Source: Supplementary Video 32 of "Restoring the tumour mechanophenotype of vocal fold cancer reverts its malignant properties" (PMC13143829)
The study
The authors compare cell lines derived from patients with early (T1) and advanced (T3) vocal fold cancer with non-cancerous human keratinocytes (HaCaT), examining how the cells adhere to matrix and to each other, move, and respond to mechanical stimuli.

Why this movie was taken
It belongs to a set in which monolayers of each cell type are filmed with control IgG or with antibodies that block integrins (receptors for extracellular matrix). Here, T3 cells (UT-SCC-103) on plastic coated with collagen I and fibronectin are in growth medium with two antibodies together, P1B5 against integrin α3 and P5G10 against integrin α6 (10 µg/ml); both subunits belong to laminin-binding integrins. Single panel, greyscale, no fluorescent marker described. Incucyte S3, ×20, one image every 10 min; caption says 24 h, printed clock runs from 0 h to 22 h 40 min. Frames are repeated in the file (about 137 distinct). No scale bar. The set was used to measure cell velocities by particle image velocimetry.

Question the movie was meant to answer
How do cells in a T3 monolayer move over about a day when integrins α3 and α6 are both blocked?

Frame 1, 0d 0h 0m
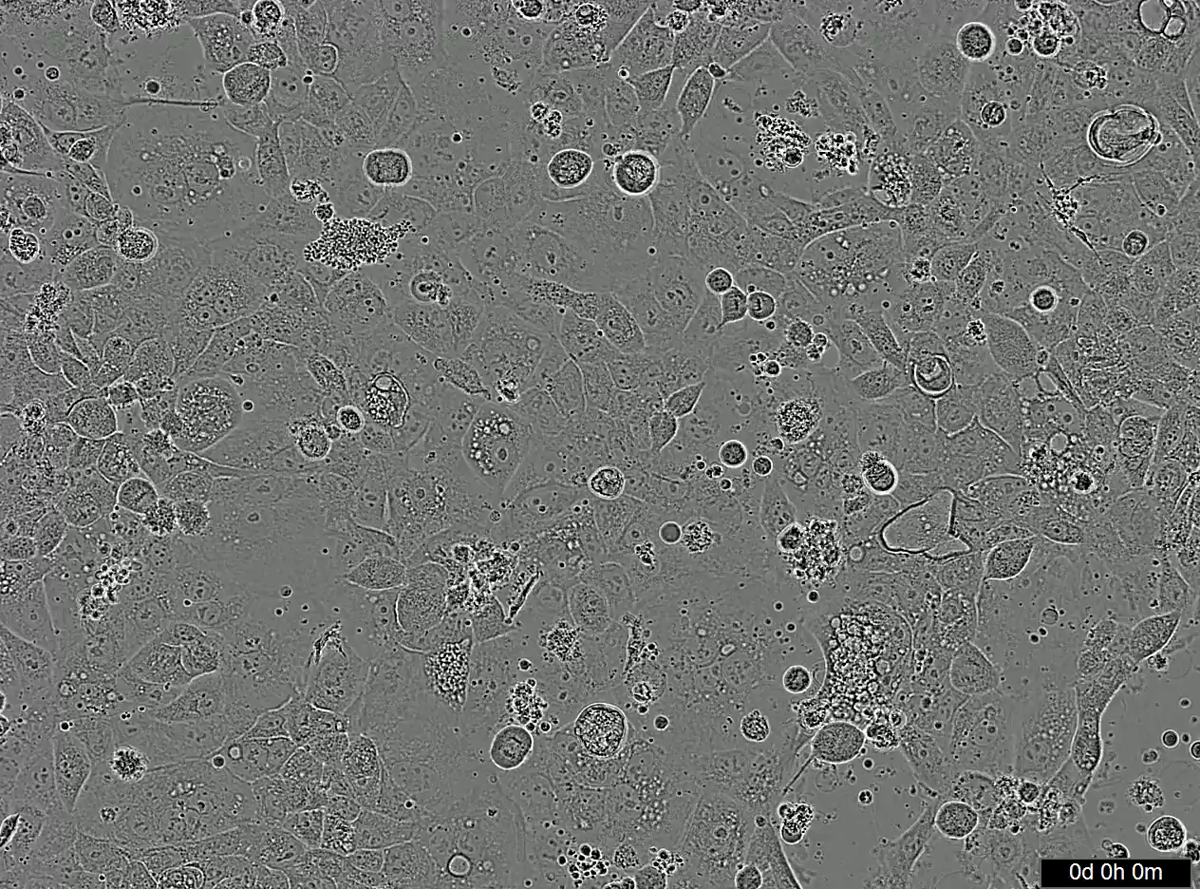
These squamous carcinoma cells from an advanced vocal fold tumour form an epithelial sheet, in which each cell grips the matrix below through integrins and its neighbours through cell-cell junctions. How they move depends on the balance between traction on the matrix and the pull of attached neighbours. The coating offers collagen I and fibronectin, bound mainly by other integrins such as α2β1 and α5β1. The integrins blocked here, α3β1 and α6 paired with β1 or β4, bind laminin, which the cells would have to supply themselves; keratinocytes and several carcinoma lines lay down laminin-332 on culture plastic, and blocking α3 and α6 together almost abolishes keratinocyte spreading on it (PMC3341393). The experiment therefore asks how much the sheet's movement depends on gripping that probable self-made matrix.

At the start the sheet is nearly confluent and still attached, with bare areas left at a few edges. It is strikingly uneven: small, tightly packed cells adjoin very broad, thin ones, some full of vesicles, suggesting differences in spreading and perhaps ploidy. Two joined cells near the centre each carry a dark bar, the bars parallel on either side of a narrow waist, as separated chromosome sets would lie late in division, so some cells are dividing. Granular clumps and clustered blebs look like dying cells and debris. With no earlier frame, none of this can be credited to the antibodies, and movement cannot yet be judged.

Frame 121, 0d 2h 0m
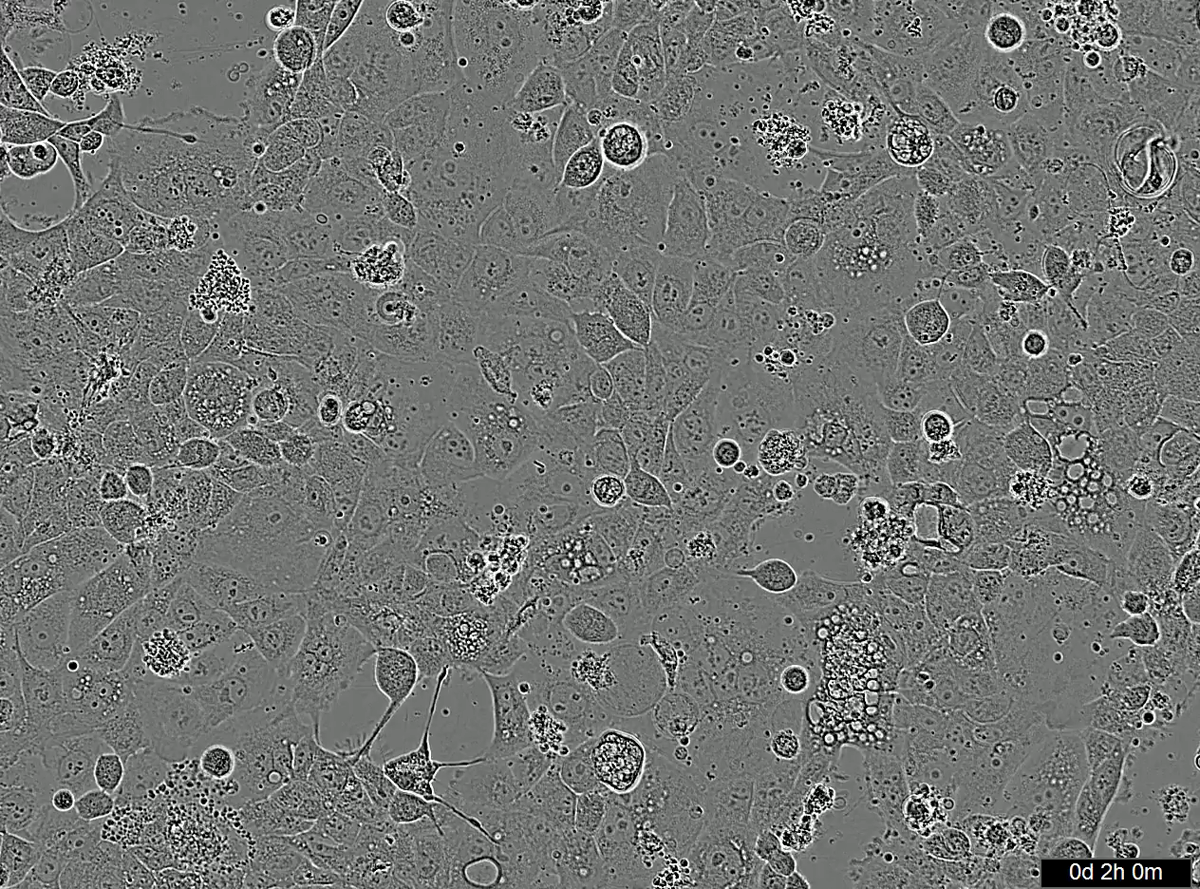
The sheet is under contractile tension, and it opens where one broad cell gives way. In the lower part a thin, spread cell turns coarsely granular from about 40 min and by 1 h 10 min has shrunk to a star-shaped body, leaving a gap crossed by taut strands; cells on the rim stay attached, some drawn out along those strands. Because granularity comes before the recoil, a blebbing or dying cell may have let go, rather than healthy neighbours being pulled apart. Weakened laminin grip could contribute; only the IgG control can separate these. New or larger bare areas also appear near the upper edge and beside a granular cell cluster, whereas a dark-rimmed clear pocket nearby, probably a large fluid-filled vacuole rather than a hole, shrinks.

Division continues: the joined pair with parallel bars is two cells by 10 min and flat by 30 min, as expected of late division, and at least two rounded cells split within 20 min. Two vesicle-filled cells develop much larger vacuoles, probably by fusion or fluid uptake, perhaps from stress. Neighbouring patches move differently, with no shared direction across the sheet.

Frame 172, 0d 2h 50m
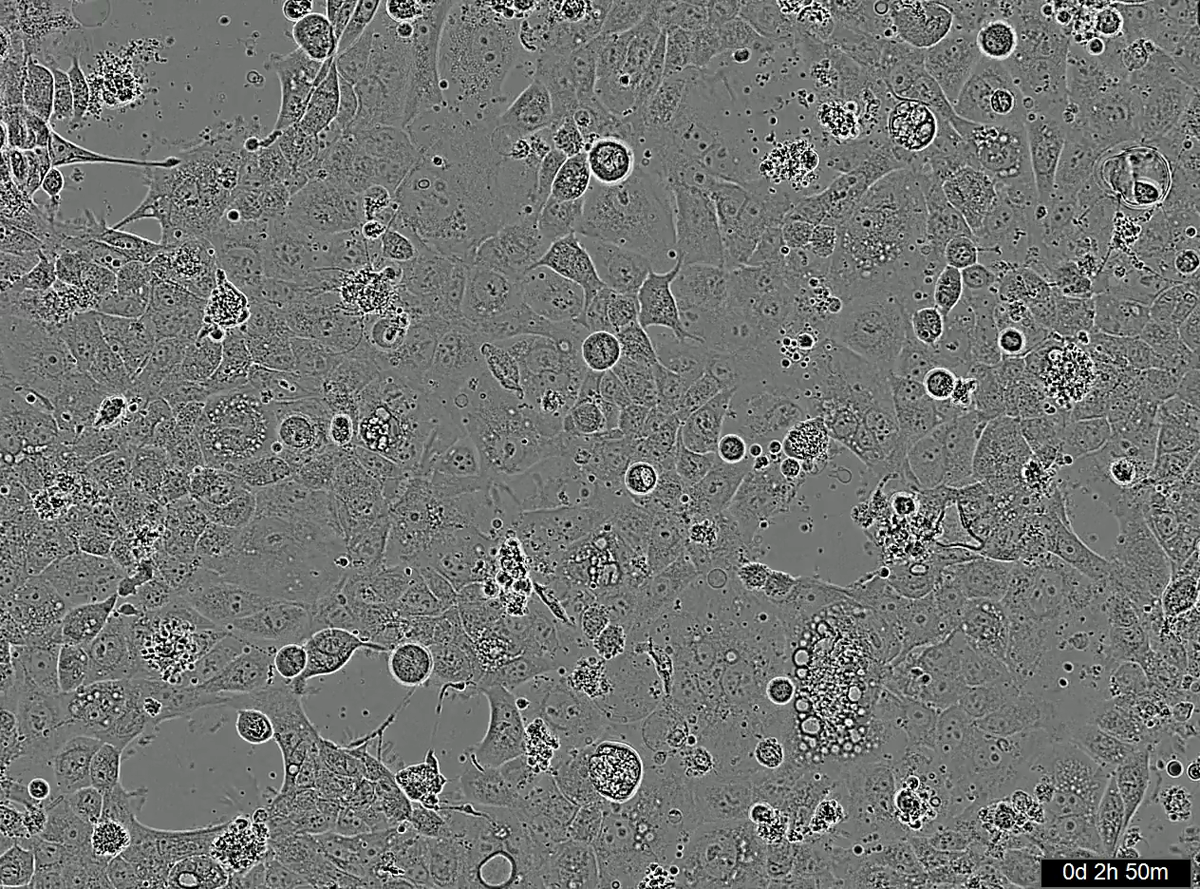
Large, stressed-looking cells keep giving way, exposing the matrix wherever neighbours do not immediately fill in. In the lower left, a broad granular patch, probably one very large cell, peels back by 2 h 10 min and shrinks to compact clumps by about 2 h 30 min, leaving a bare area beside the earlier tear. It is already full of droplets at 2 h, before it peels, like the cell that opened the first tear. Blebbing death that then released stored tension is therefore at least as likely as adhesion failing first.

One of the two vacuolated cells also collapses, into a granular ball over roughly 30–40 min. It exposes a gap that neighbours have clearly narrowed by 2 h 50 min, showing that these cells can still spread with both antibodies present. The other vacuolated cell stays spread, so large vacuoles do not mean imminent collapse. At the lower tear, the tailed cell rounds up and its tether retracts, from lost adhesion or mitotic entry.

At least three cells divide, so proliferation continues alongside this loss.

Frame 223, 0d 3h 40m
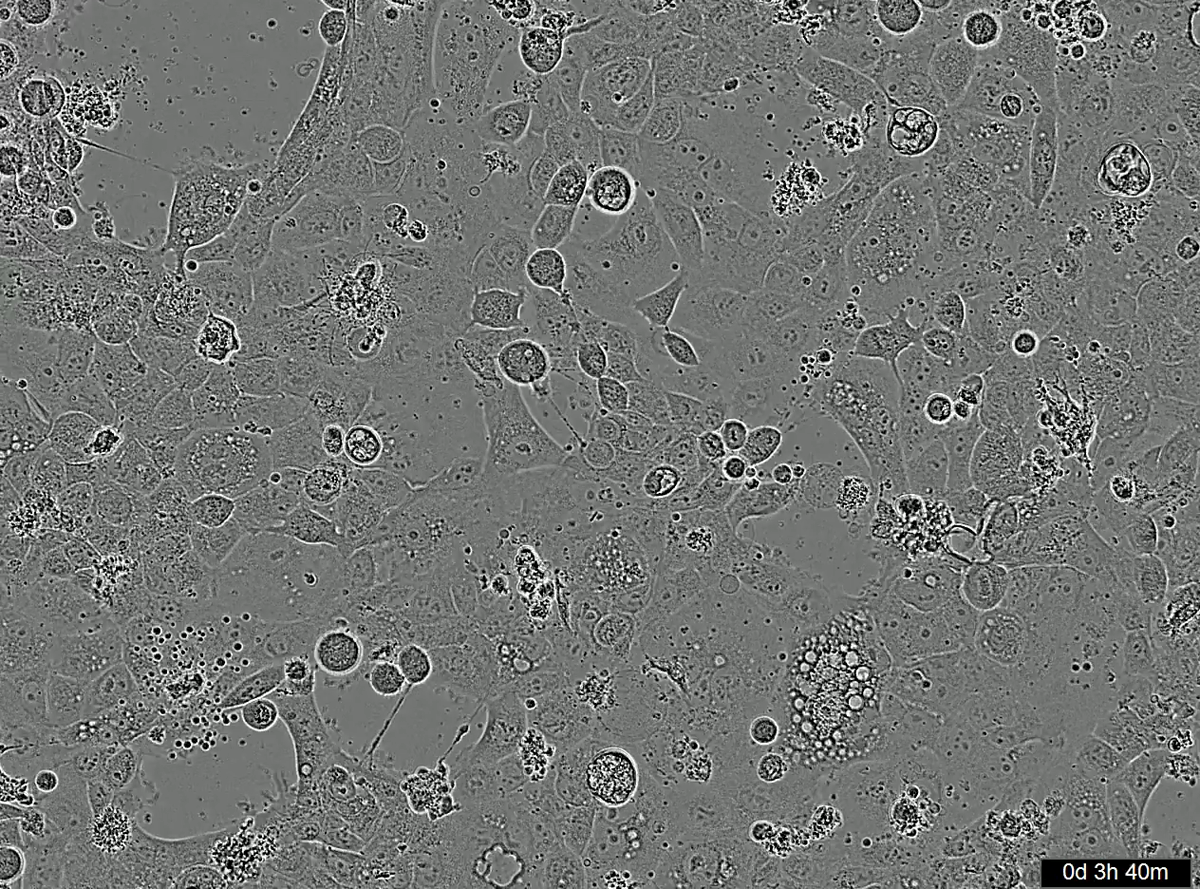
Bare matrix keeps opening where single large cells draw in under tension. Left of centre, a large granular cell contracts from about 3 h 10 min into a sphere by 3 h 40 min, and a slit opens beside it, bounded by a smooth, apparently bare area. At the upper-left gap, the thick tether thins or breaks by 3 h 20 min and a broad cell draws itself in, as if contractile pull now meets less resistance. Antibody-weakened laminin grip remains only one possible cause.

Rounding can also be mitotic: the round cell at the lower tear's edge divides between 3 h 20 and 3 h 30 min, favouring mitosis over lost adhesion there, another near the centre splits by 3 h, and a tethered spindle-shaped cell in the upper centre is two joined cells by 3 h 20 min. Dividing cells normally loosen their matrix contacts, so mitosis may briefly weaken the sheet.

Death continues too. The granular clump beside the lower tears disperses into scattered droplets from about 3 h 10 min, probably as a dying cell ruptures. The large vacuolated cell still stays spread.

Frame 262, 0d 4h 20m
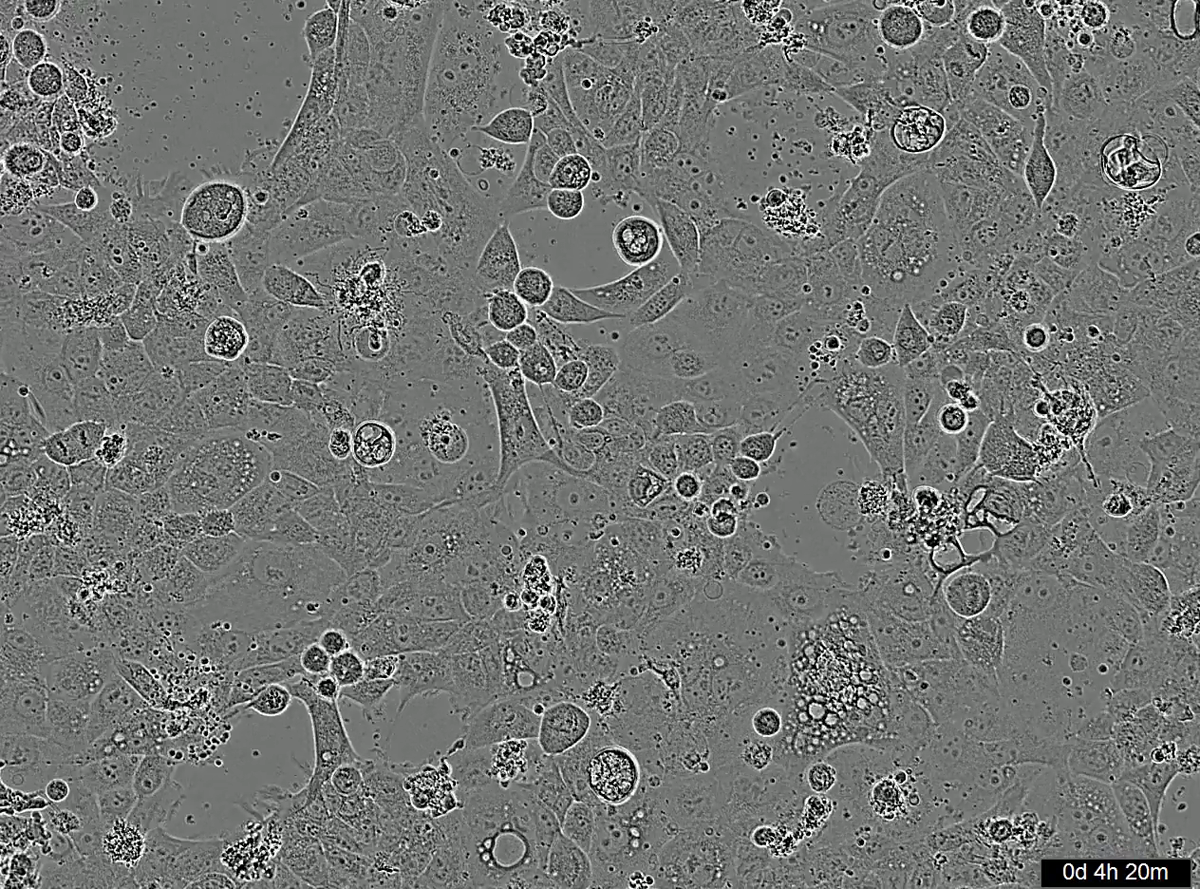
The sheet pulls apart where cells round up, yet closes gaps where cells flatten again. Near the upper centre, an opening beside a vacuole-bearing sphere widens from 3h 50 to 4h 20; its lower neighbours are drawn into a narrow curved rim, as expected of cells stretched or contracting while still joined. The sphere, rounded since the first frame, jumps aside by nearly its own width as the opening forms, so its grip is probably weak. The broad cell at the upper-left gap, which had drawn itself in, becomes an oval by 3h 50 and then a large sphere. Mitotic entry or lost grip could explain it; whether it divides will help decide.

At the lower tear, the recent daughters respread within about 20 to 30 min and help narrow the gap, so rebuilding adhesion does not require unblocked α3 and α6, perhaps because the collagen and fibronectin receptors suffice. Beside them, a very large round cell turns irregular at 4h 0 and yields at least three small round cells by 4h 20. The large cell that rounded left of centre becomes about three unequal cells by 4h 10. Both look like multipolar mitoses, which would fit the suspected ploidy differences.

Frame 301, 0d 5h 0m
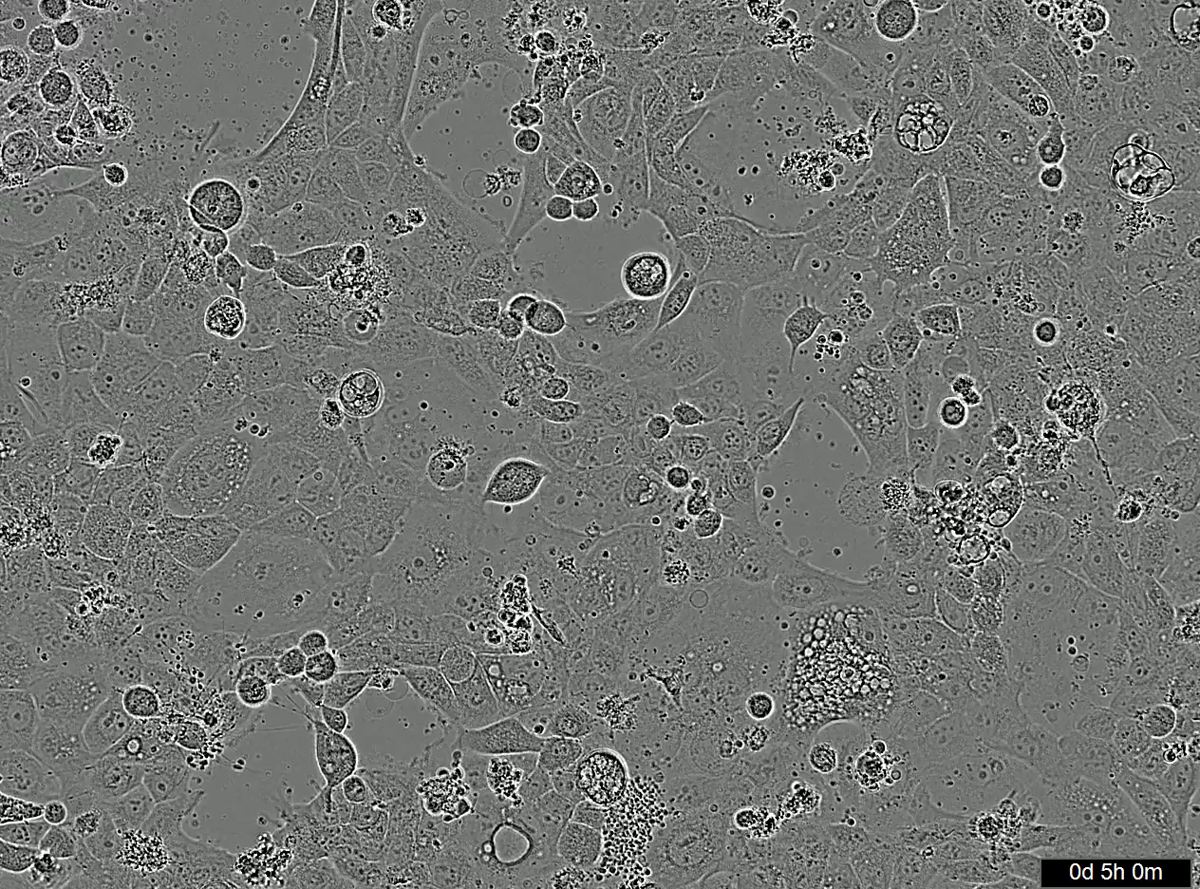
The sheet is still shedding tension through single cells letting go. Below the upper-central opening, a stretched triangular cell loses its upper attachment by 4h 40 and contracts within about 10 min to a lemon shape, still pointed at two ends. Actomyosin recoil after adhesion fails would fit, though mitotic rounding is not excluded. Farther up, the margin left of the small round cells pulls back, exposing a new bare strip.

Division remains active: a round cell near the upper-central opening splits by 5h 0, another just below it passes through a dumbbell shape at 4h 40, and a spindle-shaped cell to the upper right rounds up and forms a pair by 4h 50. A large round cell to the right gives several smaller ones, perhaps another multipolar mitosis. The big sphere at the upper-left gap has not visibly divided, leaving its rounding unexplained.

Beside the granular ball in the lower centre, a vesicle-filled area becomes a mass of droplets by 4h 50, probably a dying cell breaking up.

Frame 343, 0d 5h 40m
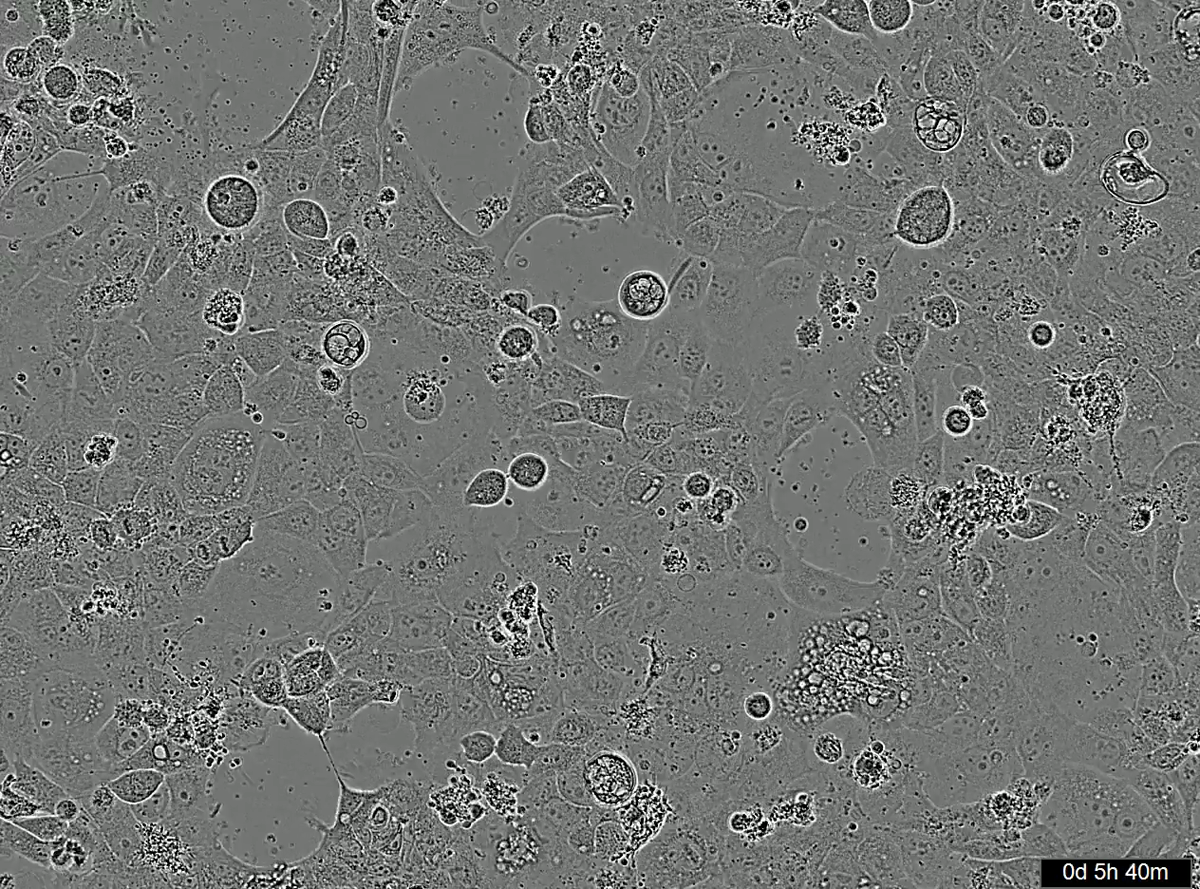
Much of the rounding now proves to be cell division, which only briefly loosens the sheet. The lemon-shaped cell near the centre begins splitting by 5h 20 and leaves two round daughters by 5h 30, so its contraction was mitotic rounding rather than simple failure of adhesion. To its upper right, a tailed cell rounds up and divides by 5h 20; one daughter spreads while the other stays a small spiky ball at 5h 40, so sister cells do not all regain their grip equally, or one is failing.

Recent small round cells at the upper-central opening also spread along its margin within about 20 min, so matrix attachment still recovers quickly in many cells with both antibodies present. The sheet nonetheless stays under strain: the tailed cell bridging the lower tear probably divides by 5h 10, and the two sides are then joined only by a thin strand as bare matrix opens beside it.

A very large granular cell on the right draws in from a polygon to an oval over 40 min, trailing a fine strand, so it may be entering mitosis or detaching. The upper-left sphere remains undivided, suggesting delayed mitosis or lost grip.

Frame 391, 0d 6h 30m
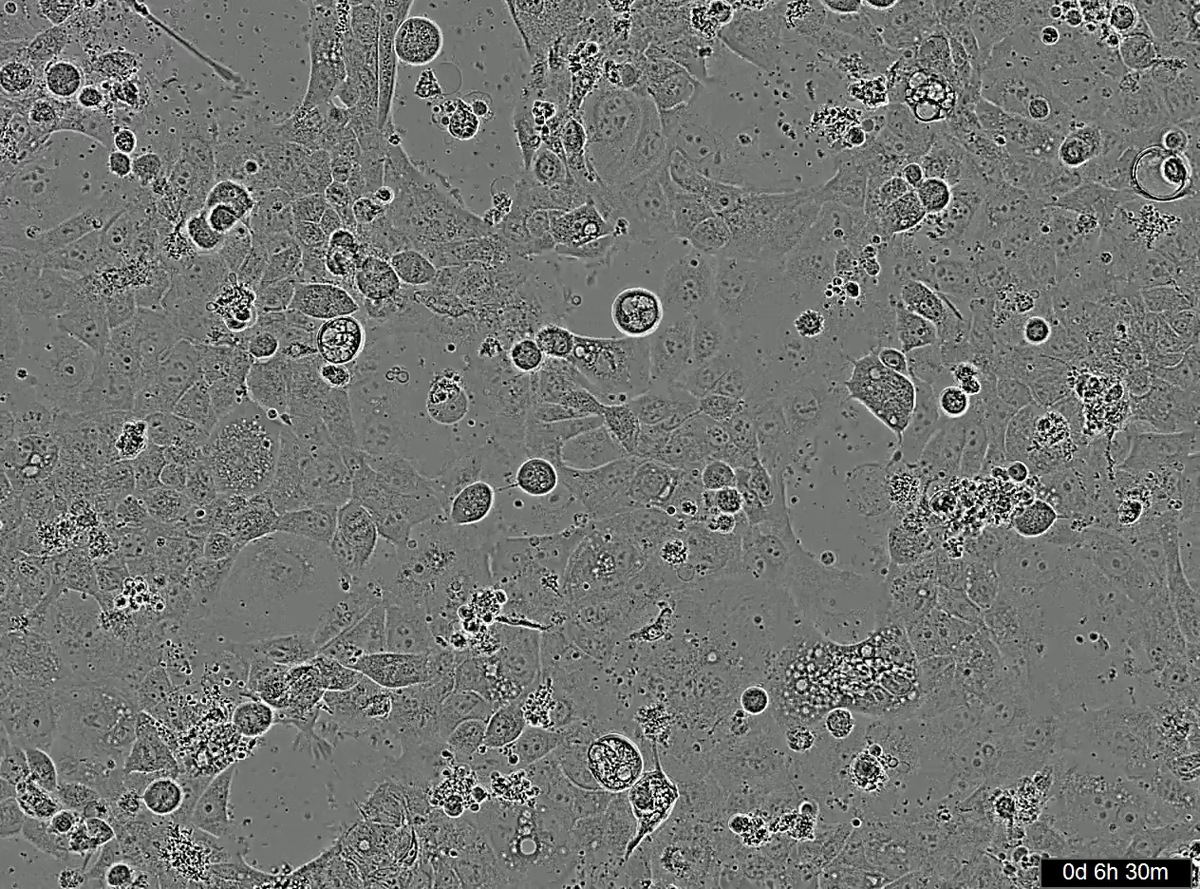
The sheet's largest cells now appear to finish long, abnormal mitoses. The upper-left sphere, rounded since about 4h 20, becomes a lumpy cluster at 6h 0 and resolves into about three smooth round cells by 6h 30. The big granular cell on the right, which I thought might be detaching, bubbles at 6h 10 and gives about four round cells by 6h 20. Multipolar division fits both; extra centrosomes in polyploid cells would probably slow spindle assembly. Apoptotic fragmentation can also bleb, so respreading would be the better proof. A smaller oval beside the upper-left sphere supplies that: it lobes at 5h 50, is three cells at 6h 0, and they flatten by 6h 30. The lemon-shaped cell's two daughters, by contrast, stay round and joined by a thin thread.

Tension meanwhile keeps opening the sheet. The broad cell bridging the upper gap lets go by 5h 50 and draws back to its edge; the large sphere there by 6h 30 is probably that cell, with a blebbing clump beside it. The thin strand across the lower tear parts by 6h 30. Right of centre, a vesicle-filled cell contracts into a compact, tailed polygon, mostly by 6h 20, from failing adhesion or early mitotic rounding.

